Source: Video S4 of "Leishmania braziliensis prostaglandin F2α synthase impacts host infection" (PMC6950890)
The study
The authors examine the parasite enzyme prostaglandin F2α synthase (PGF2S): when it is made, where it is located, and what part it may play in infection of mouse macrophages.

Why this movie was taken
It is the control for movies of parasites carrying PGF2S fused to mCherry. Here mouse bone marrow-derived macrophages were infected with L. braziliensis (strain Lb2903) expressing mCherry alone from the ribosomal locus. Macrophages were exposed to late stationary-phase promastigotes for 2 h, washed, and kept at 33 °C and 5% CO2 during imaging. Single panel: mCherry fluorescence, shown in cyan pseudocolour, merged with bright field (grey). The paper describes imaging for up to 48 h; the exact interval and the start and end times of this file are not stated, and no clock is printed. A scale bar is visible in the first frame, but its length is not given for this video. The first and last frames show different-looking fields; whether the file joins several fields is not stated.

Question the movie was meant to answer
Where is the fluorescence of mCherry alone in infected macrophages, and does its distribution change over time?

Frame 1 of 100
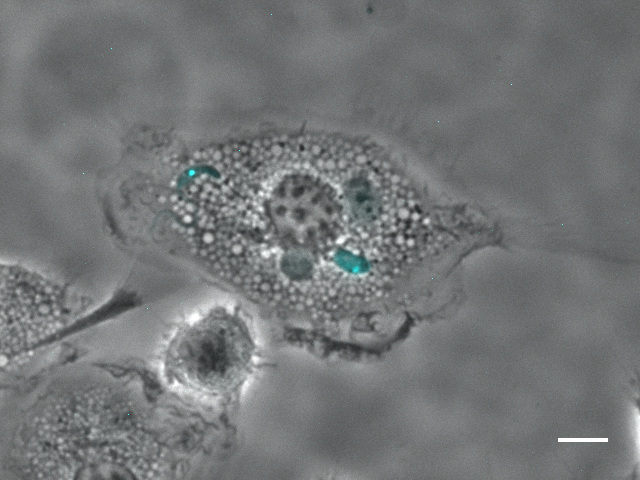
A bone marrow-derived macrophage is hosting *L. braziliensis*. Macrophages normally engulf promastigotes into phagosomes that fuse with lysosomes. *Leishmania* survives there, and over hours to days the elongated promastigote becomes a smaller, rounder amastigote with a very short flagellum. Here the parasites make untargeted mCherry from the ribosomal locus, so the signal should fill the parasite cytosol. This sets the baseline for PGF2S-mCherry: any signal that reaches the host with the fusion but not with mCherry alone would point to PGF2S itself.

The central macrophage is well spread, with thin ruffled margins, a nucleus with dark chromatin or nucleolar clumps, and cytoplasm packed with round granules, probably vacuoles, lipid droplets or both. mCherry is concentrated in discrete bodies: a compact, elongated parasite near the nucleus and a curved one toward the cell edge, each with a brighter spot. In the fluorescence-only version of this field the curved parasite also has a long, wavy, mCherry-filled flagellum, so it is still a promastigote. The bright spots could be mCherry collected in a parasite lysosome-like compartment, since its fluorescence persists in acidic lysosomes (PMC3931630). Two larger, fainter bodies flank the nucleus; they may be vacuoles holding parasite remnants or released protein. The host cytoplasm has only a trace of haze that spares the nucleus. The small neighbour, which has no visible parasite, has a trace too, so this is probably autofluorescence and mCherry is not measurably spreading into the host at this point.

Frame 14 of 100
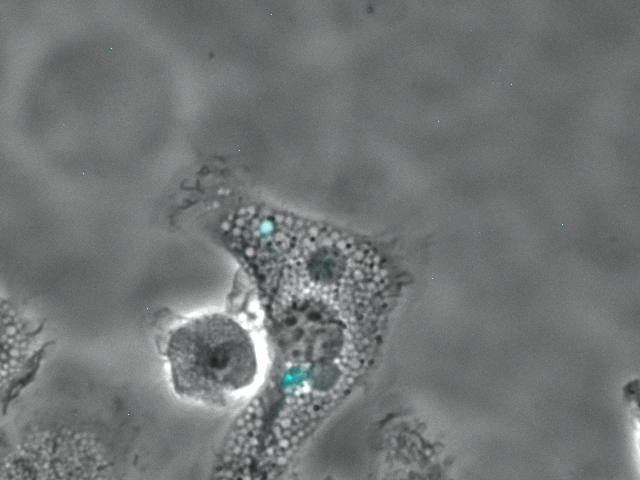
The macrophage is crawling and reshaping while carrying its parasites. It slides against the small round neighbour and bends around it, changing from broadly spread to a narrow, tapering body, probably through actomyosin-driven protrusion and retraction. The round cell stays outside, so the contact does not amount to engulfment here.

The curved parasite near the cell edge is breaking up. Its bright spot is gone by frame 5; its long flagellum beads into separate mCherry puncta from about frame 6; its total mCherry falls by nearly half by frame 11; then one end swells and the rest is drawn in, leaving a single compact, refractile body by frame 13. Losing mCherry and fragmenting the flagellum before rounding fits death and condensation better than a turn towards an amastigote or an end-on view.

The other bright parasite stays elongated and holds its mCherry. A single unbroken flagellum trails from it, clearest in the fluorescence alone from frame 5, so it is still a promastigote. It shifts past the faint body beside the nucleus, so it is probably in a separate, mobile vacuole.

Both faint bodies persist, travelling with the nucleus; the one farther from the bright parasite looks rounder and darker. Apart from the puncta beside the dying parasite, mCherry remains in discrete bodies, with no clear rise across the host cytosol.

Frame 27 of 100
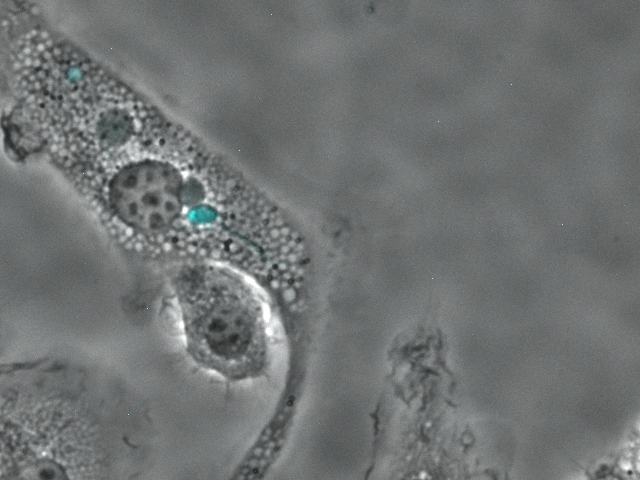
The macrophage reverses direction and polarises. Its nucleus first shifts toward the rear, then a broad ruffling front forms and the body surges away, leaving a long, thin tail hooked around the neighbour. This fits actin-driven protrusion followed by slower rear detachment. The neighbour also elongates but remains outside.

The bright parasite travels with the nucleus and the adjacent faint body. It is a smooth oval that still carries its long, thin flagellum, filled with cytosolic mCherry and, by frame 27, stretched out about three body lengths from it. The flagellum was already there before this interval and can be followed on and off as the parasite dips out of the field, so the parasite remains promastigote-like rather than a finished amastigote.

The compact body that came from the crescent parasite loses its refractility and dims by about a fifth to a small round spot, barely larger than the host granules. Its persistent roundness argues against an end-on view, and the steady dimming, while the neighbouring parasite keeps its signal, favours degradation over bleaching or healthy differentiation. The small puncta shed earlier fade to one or two specks nearby. Even so, mCherry does not visibly build up in the host cytosol, and both faint bodies persist.

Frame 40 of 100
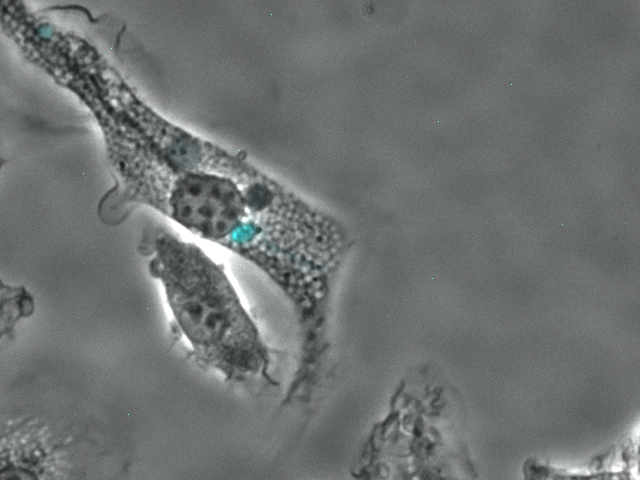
The macrophage stretches between two ends: the arm holding the former crescent parasite thins into a granule-filled neck with dark lengthwise strands, probably organelles aligned on microtubules, while the nucleus and most cytoplasm shift back toward the trailing side. The tail around the neighbour thins and, late on, shortens, as expected when rear adhesions release. The neighbour repeatedly touches and separates, still outside.

The bright parasite stays oval and docked by the nucleus, its brighter end mostly toward the nucleus and its flagellum toward the periphery. The flagellum bends and swings from frame to frame but stays continuous, and its reach is only slightly less at the end of the interval than at the start. The parasite's total mCherry is also unchanged, so it shows no sign of losing its flagellum or breaking down yet.

The distant faint body is drawn against the nucleus and shows small dark inclusions, favouring a vacuole with contents. The crescent's round remnant keeps fading, by about another fifth. That is slow loss, consistent with mCherry resisting an acidic compartment (PMC3931630) without being immune to degradation. The host cytosol still gains no clear signal.

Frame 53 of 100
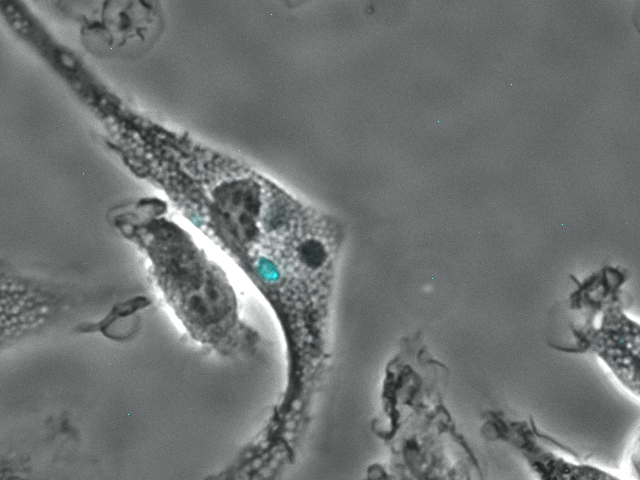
The macrophage turns its former trailing side into a new front. The tail retracts, a ruffling lamella spreads there, and it then sweeps past the neighbour and lengthens into a second arm. With opposite ends now pulling, the cell is drawn into a bow and its nucleus ends up narrow and wedge-shaped, probably squeezed by actomyosin tension.

The small remnant of the crescent parasite leaves the opposite arm and reaches the nucleus, as expected if dynein carries its phagolysosome inward along microtubules. The two faint bodies part: one slips around the nucleus, while the denser, rounder one moves toward the new front. They are therefore separate compartments, not fixed to the nucleus.

The bright parasite loses its flagellum from view abruptly. The flagellum is whole and about three body lengths long at frame 42, absent at 43 and does not return by 53, although the body is sharp and lies flat, leaving only a punctum or two beside it. Shedding or very fast shortening would explain this better than tilt. The body keeps its size and its mCherry, unlike the crescent parasite, so this could be an early step towards an amastigote, though flagellar loss alone does not prove it.

mCherry stays mainly in discrete bodies, both here and in a second infected macrophage entering the field.

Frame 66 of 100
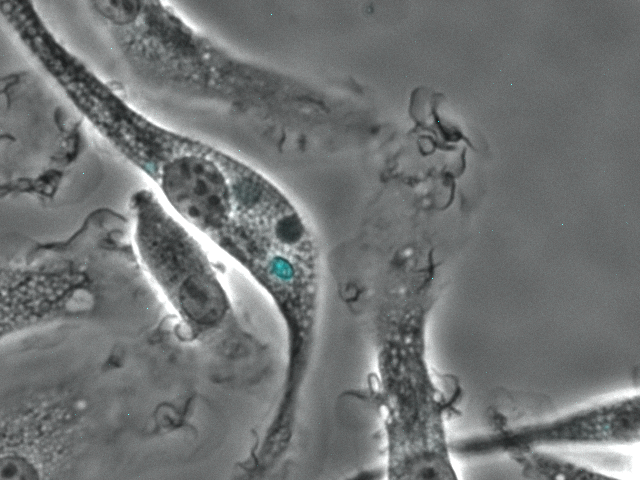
The macrophage gives up its newer arm and shifts its weight back toward the older one. The newer arm thins to a slender tail, while the nucleus slides the opposite way and, late in the interval, swells quickly from an angular wedge to a smooth oval. That fits release of the squeezing suggested earlier, probably as adhesions in the failing arm weaken.

The bright parasite makes a round trip: it moves away from the nucleus into the arm, then returns beside the dense round body as the arm narrows. Its vacuole is therefore not tethered to the nucleus; motor transport or cytoplasmic flow could carry it. It varies between lemon-shaped and oval without a flagellum. After staying level until about frame 57, its total mCherry drops by roughly a fifth by 66. A late start argues against simple bleaching and could mean less synthesis or early breakdown. The remnant stays on the nucleus's other side, still fading.

In the second infected macrophage, a compact mCherry spot blurs into a patch near the nucleus while a smaller punctum in the same cell stays sharp; the spot moving out of focus is the simplest reading.

A weak haze that spares the nucleus now shows in the central host as the cell narrows. The second macrophage and, late on, a tall neighbour without a clear parasite show it too, so autofluorescence seen through thicker cytoplasm is more likely than leaked mCherry, though traces of leakage cannot be excluded.

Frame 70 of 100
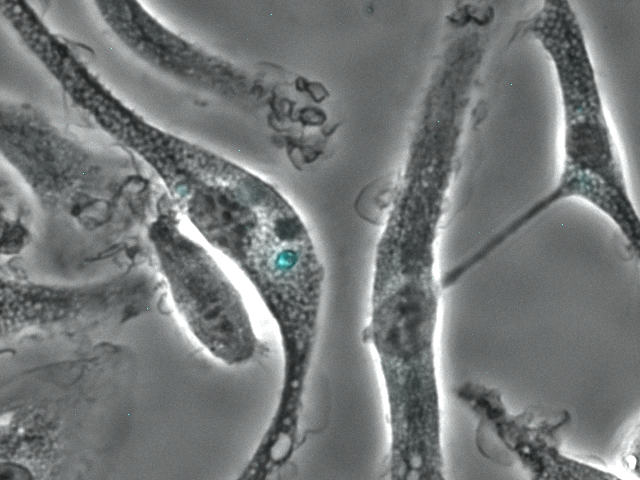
The second infected macrophage is migrating up alongside the tall macrophage, tethered to it by its own rear. It pushes out a ruffling front in a new direction, its nucleus and granules follow, and its old arm is drawn into a thin, straight strand under tension. The strand's far end moves with the tall cell's nucleus, so it is probably stuck to that cell's surface rather than to the dish. The tall cell advances behind a ruffling lamella that narrows to a small tip.

In the second macrophage, the mCherry signal returns on one side of the nucleus as a single soft-edged body, with a small sharp punctum on the other side; in the merged view the soft body breaks up into apparent puncta among bright host granules. One out-of-focus parasite or remnant explains it. The tall cell is different: its tint is diffuse, fills the cytoplasm and spares the nucleus, without a discrete body. That pattern fits general cytoplasmic autofluorescence rather than mCherry in lysosomes.

The central host barely moves. Its nucleus loses its smooth outline, while its parasite remains a compact oval near the dense body, its mCherry still edging down. The host's weak haze shows no clear rise.

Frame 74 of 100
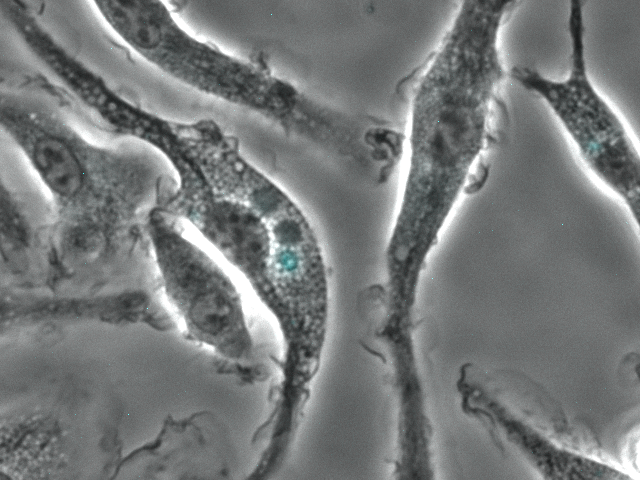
The two right-hand macrophages are pulling apart. The tall cell's nucleus advances and its rear collapses into a thin tail, and the second infected macrophage's contact point rides up with it, supporting adhesion to that cell's surface. The strand shortens, stretches again, then ends as a blunt stub close to the tall cell, probably releasing. The infected cell reverses, its nucleus shifting away as the arm it had just extended thins into a strand, so the earlier advance was brief.

Its soft mCherry body sharpens into one compact spot, clearest at frame 73, about as bright in total as before it blurred near frame 60. So it did not break down or leak in between; it is a discrete parasite or remnant that had left focus.

In the central host, the parasite becomes rounder, paler and mottled beside the dense body. Its strong blur at frame 73 is a focus change, but its total mCherry does not recover when it sharpens at 74 and stands near 60% of its early level. The second macrophage's spot and the faint bodies do not fall in step, so bleaching or a dimmer lamp does not account for it; falling synthesis or early breakdown could. The crescent parasite's remnant also weakens, with one or two specks beside it, and the host cytosol gains no matching signal.

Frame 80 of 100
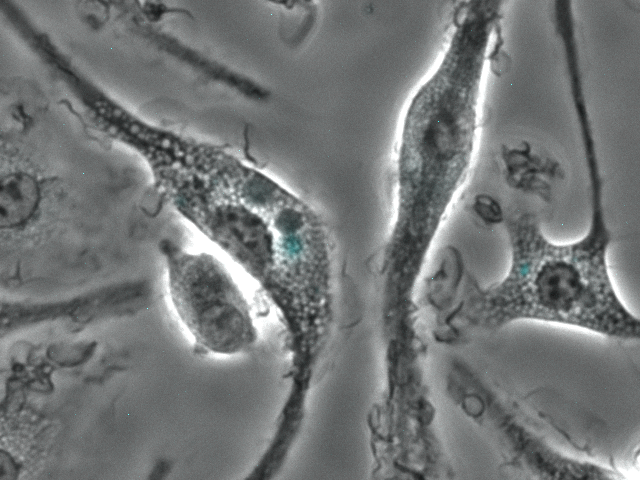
The central host holds its position, and its parasite stays docked beside the dense body and the nucleus. The parasite looks compact and sharper around frame 77, then pale and mottled again by 80. These swings in sharpness are focus or tilt, but beneath them the total mCherry stays low, at little more than half its early level, so a real decline remains likely. Losing its contents slowly and becoming smaller and rounder on the way to an amastigote are both possible. The crescent parasite's remnant also persists, faintly, on the nucleus's other side.

The neighbours are far more mobile. The upper macrophage extends a ruffling front to the tall cell by frame 76, then pulls its body away, leaving a thin tail. Contact-triggered repolarisation is possible. The second infected macrophage leaves view while still anchored by its strand, and returns at frame 80, spread toward the tall cell. Its compact mCherry spot lies ahead of its nucleus, as bright in total as before, still fitting a parasite or remnant in a mobile vacuole.

The flat macrophage on the left and the tall cell have a weak haze around an unlit nucleus without an obvious parasite, so autofluorescence probably explains it. The central host's own weak haze is no stronger than the tall cell's, which gives no sign of mCherry spreading into its cytosol.

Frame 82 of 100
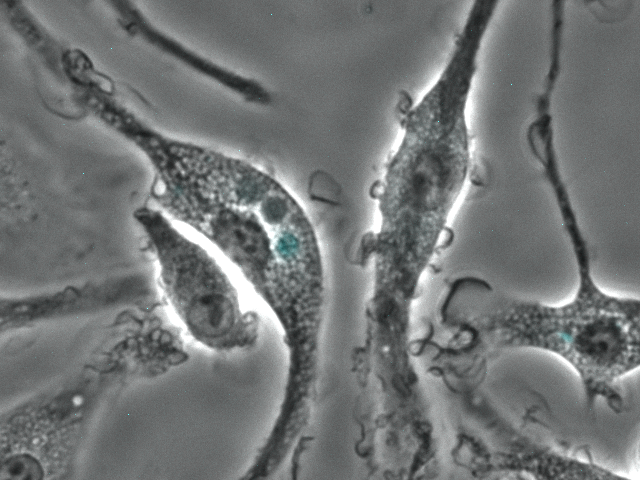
The second infected macrophage is testing several directions without committing to one. Its broad front toward the tall cell shrinks to a thin arm with a fanned tip at frame 81, then refills with granular cytoplasm behind large curled ruffles at 82, as expected from cycles of actin-driven protrusion and retraction. Its long strand also ruffles along its length and shows a free tip at 81 before reaching out of view again, so it is at least partly an active protrusion, not just the anchor I described. The mCherry spot changes outline but stays beside the nucleus throughout, so its vacuole probably moves with the perinuclear organelles.

The central host pushes granular cytoplasm into its previously thin lower arm, which widens, while its upper arm narrows and ruffles. Its parasite stays docked and is now nearly round; again mottled at 82, it shows no clear flagellum. This fits amastigote-like rounding, but an end-on view remains possible. The faint remnant persists, and mCherry still does not detectably enter the host cytosol.

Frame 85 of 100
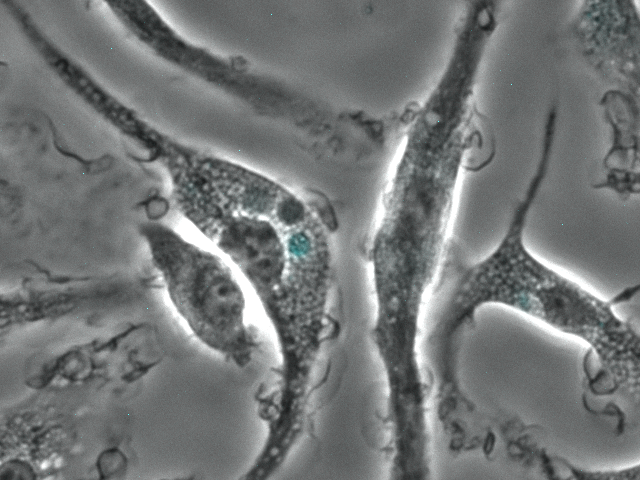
The second infected macrophage probes, withdraws, then commits toward the tall cell. Its broad arm collapses to a thin process still touching that cell at frame 83, shortens to a cupped, ruffled tip at 84, then by 85 refills with granules and fans along the tall cell's flank, the nucleus following. Meanwhile its long strand shortens to a tapered free tip, so it no longer anchors the cell. The mCherry spot stays on the leading side of the nucleus. It is one elongated compact body at 83 and 84 and only blurs at 85, which fits a single parasite or remnant rather than clustered vacuoles.

The central host's parasite stays round and mottled through frame 85 while the host moves around it. It is now in good focus and appears as a bright ring around a paler centre, so the mCherry is excluded from the middle, perhaps by the parasite's nucleus or a vacuole. Roundness lasting this long fits amastigote-like rounding, which in other *Leishmania* comes with a smaller, rounder body (PMC2998430), but an end-on parasite would also look ringed, and its total mCherry is still only a little over half the early level. Healthy differentiation is therefore not established. The dense body pales, then darkens again, probably through focus.

A newly arriving macrophage has a diffuse, weak tint without a discrete parasite; autofluorescence is likely, but leaked mCherry cannot be excluded there. The central host's cytosol shows no detectable gain.

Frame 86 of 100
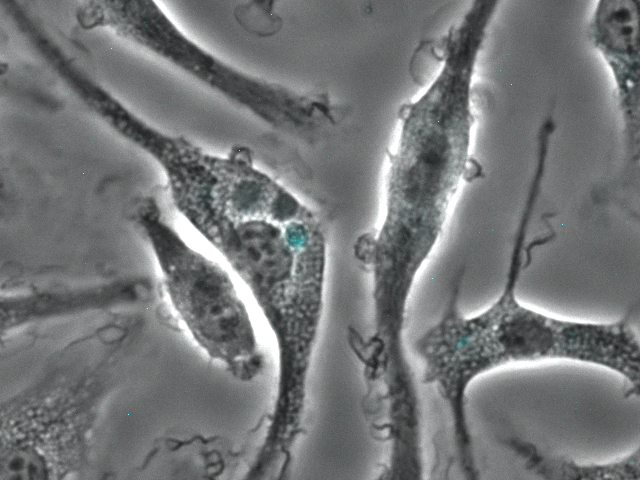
The second infected macrophage carries through its move toward the tall cell. The thin fan along that cell's flank fills with granular cytoplasm and becomes a blunt front, while the arm below narrows to a thin process and the upper strand persists. The nucleus follows, but the main mCherry spot moves farther, opening a gap of granule-filled cytoplasm between them. It is therefore not fixed to the nucleus, weakening my idea that its vacuole simply travels with perinuclear organelles; motor transport or forward cytoplasmic flow could carry it. A fainter spot lies on the nucleus's other side, so parasite material may occupy separate compartments.

The newly arrived macrophage now shows weak puncta beside a clear nucleus, favouring lysosomal autofluorescence or parasite debris over leaked cytosolic mCherry.

The central host's parasite remains compact and docked. A pale line running from it along the nucleus could be a flagellum or merely a cytoplasmic boundary, so differentiation stays unresolved. The host cytosol still gains no detectable mCherry.

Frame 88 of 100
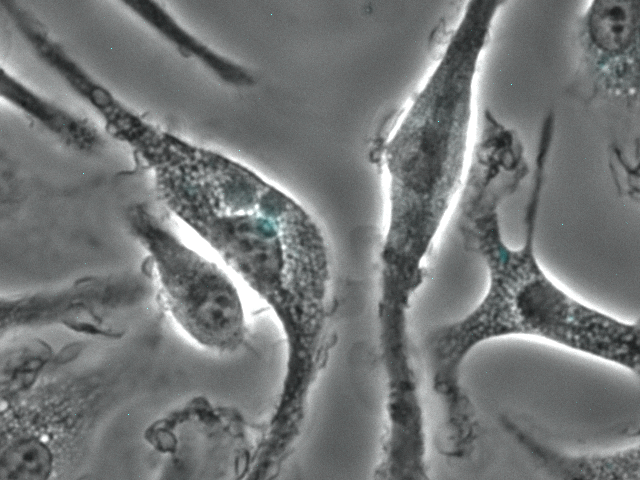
The second infected macrophage stops advancing on the tall cell and splits its front in two. Its blunt front spreads at frame 87, then by 88 the middle draws back into a smooth concave edge between an upper arm, tipped with curled ruffles, and a granule-filled lower arm. This fits competing actin-rich fronts with contraction between them, and corrects my reading that the cell had committed to the tall cell.

The main mCherry spot enters the base of the upper arm while the nucleus stays behind, so its compartment again moves independently. The spot beyond the nucleus also persists, sharper at 88, supporting separate compartments.

In the central host, the parasite stays docked as the body bows outward and the nucleus becomes more wedge-shaped. The pale line beside it is no longer distinct, so it offers little support for a flagellum. The dense body looks paler and more mCherry-tinted at 88, but overlap or defocus from the adjacent parasite could explain that. The host cytosol shows no detectable rise.

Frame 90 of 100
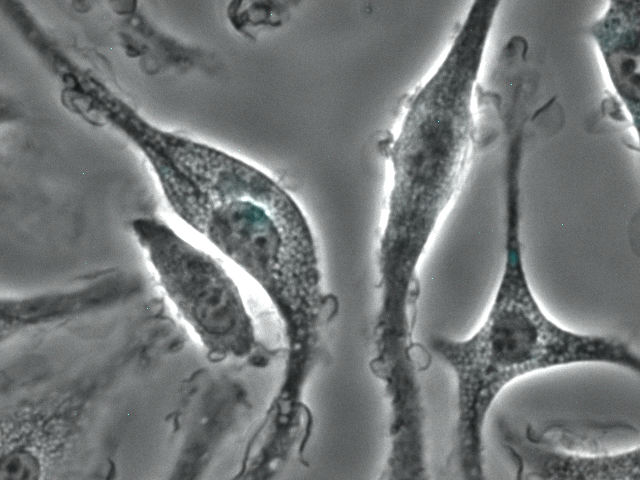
The second infected macrophage makes another short-lived push. At frame 89 its upper arm wins, and the nucleus and granules pour into it while the arm toward the tall cell thins. By 90 the upper arm has collapsed to a stalk, the nucleus is back at the junction, and granular cytoplasm fills the lower arms. Local front collapse with actomyosin contraction probably squeezes the contents back. The main mCherry spot goes out and back with the nucleus, though ahead of it, and ends in the stalk's neck. This favours bulk cytoplasmic flow as a large part of its movement. The spot beyond the nucleus dims but is still there, perhaps partly out of focus.

In the central host, the nucleus relaxes from a wedge to a rounder shape. The parasite leaves its dock beside the dense body and now overlaps the nuclear edge, its mCherry blurred to a patch over half as wide again as at frame 87 under a bright rim. The nuclear clumps stay recognisable, so the parasite has most likely moved above or below the focal plane as it rides over the nucleus, rather than spreading out. The crescent's remnant is still faintly present at the upper arm's base, and the host cytosol shows no detectable mCherry gain.

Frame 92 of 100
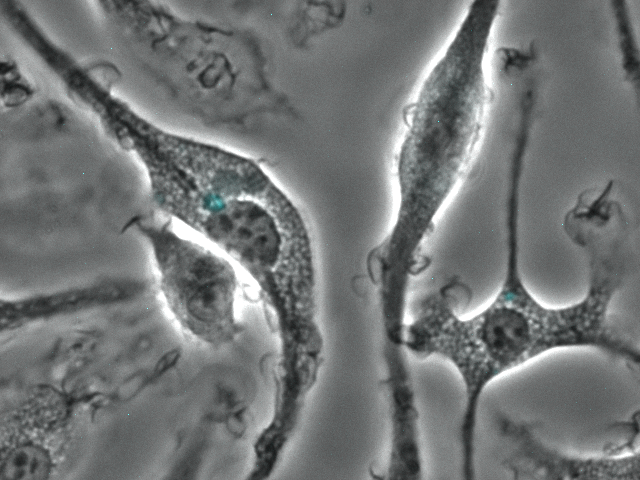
The central host's parasite changes position without its mCherry dispersing. It leaves the nuclear edge it overlapped, slides around the nucleus toward the upper arm, and by frame 92 is a compact, sharp spot again, while the dense body stays put. That settles the broad, pale patch in my last note as a parasite out of focus over the nucleus, and the bright rim, which stays beside the nucleus after the parasite leaves, is not the parasite's edge. The parasite comes back as a small oval rather than the ringed disc seen earlier, so part of its earlier roundness was probably viewing angle; its total mCherry stays well under half to about half of the early level. Its vacuole is mobile along the nucleus, probably by motor transport, since the surrounding cell shifts little. The faint crescent remnant persists, and the host cytosol shows no detectable gain.

The second infected macrophage spreads broadly at frame 91, then contracts between competing ruffled arms at 92. One arm touches the tall cell, while the lower arm thins to a strand. Its mCherry spot drops from the stalk's neck to near the nucleus as granular cytoplasm refills the body, which fits the bulk flow proposed earlier. The small neighbour shortens and rounds, leaving a thin retracting tip, still outside the host.

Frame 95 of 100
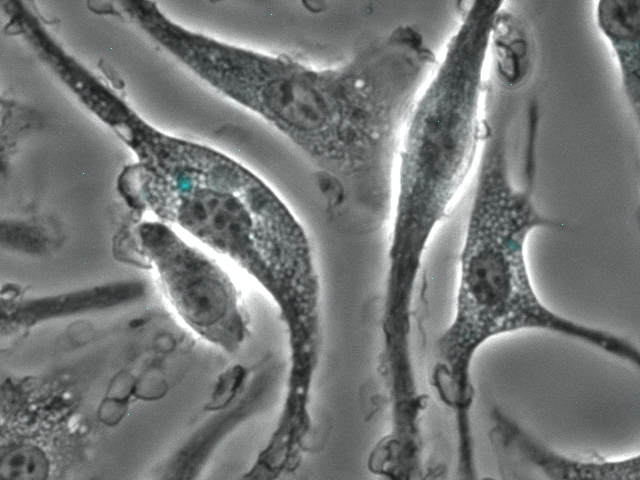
The second infected macrophage repolarises again, this time along the tall cell's flank. Its body fans toward that cell at frame 93, then draws in around the nucleus at 94 as a new thin process rises beside the tall cell. By 95 granular cytoplasm fills that process and the nucleus elongates along it, while the older upper arms collapse. Its mCherry spot is a sharp, short rod that swings round between 93 and 94 but broadly follows the nucleus, again fitting a single body carried by bulk flow.

The upper macrophage advances more directly: its lamella extends to the tall cell, then its nucleus and granules follow, without a discrete mCherry body.

The central host's parasite separates from the nucleus and moves toward the upper arm, remaining compact and mCherry-bright. Its nearly still surroundings again favour motor transport of its vacuole over whole-cell flow. The dense body stays by the nucleus, but looks paler. Large ruffles now curl where host and small neighbour meet, yet the neighbour remains outside. The host cytosol still shows no detectable mCherry gain.

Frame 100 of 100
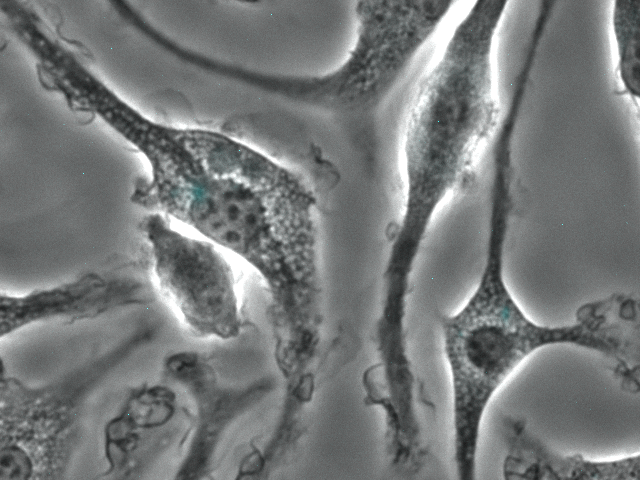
The second infected macrophage abandons its climb along the tall cell. At frame 96 its body stretches into the process, but by 97 the nucleus is back at the junction, and by 98 the process has thinned. Granules briefly refill it at 99 before it empties again. The cell ends with concave edges drawn between several arms and a round nucleus, probably from actomyosin tension between opposing adhesions. Its main mCherry spot stays beside the nucleus, and a fainter one persists on the other side, supporting separate compartments.

The upper macrophage turns along the tall cell and nearly leaves view, trailing a thin tail.

In the central host, the parasite returns to the nuclear edge, so its outward move was brief. It stays compact until 99, then blurs at 100, as it did in earlier focus shifts. In focus it is now clearly smaller than in the first half, and its total mCherry is only about two-fifths of its early level, more than the second macrophage's spot has lost. It is therefore shrinking and losing reporter, whether through amastigote differentiation or slow killing; its fate remains unresolved. To the end, mCherry alone stays mainly in discrete bodies. The host's weak haze is no stronger than that of the parasite-free tall cell, so there is no detectable build-up, though weak leakage could be missed.

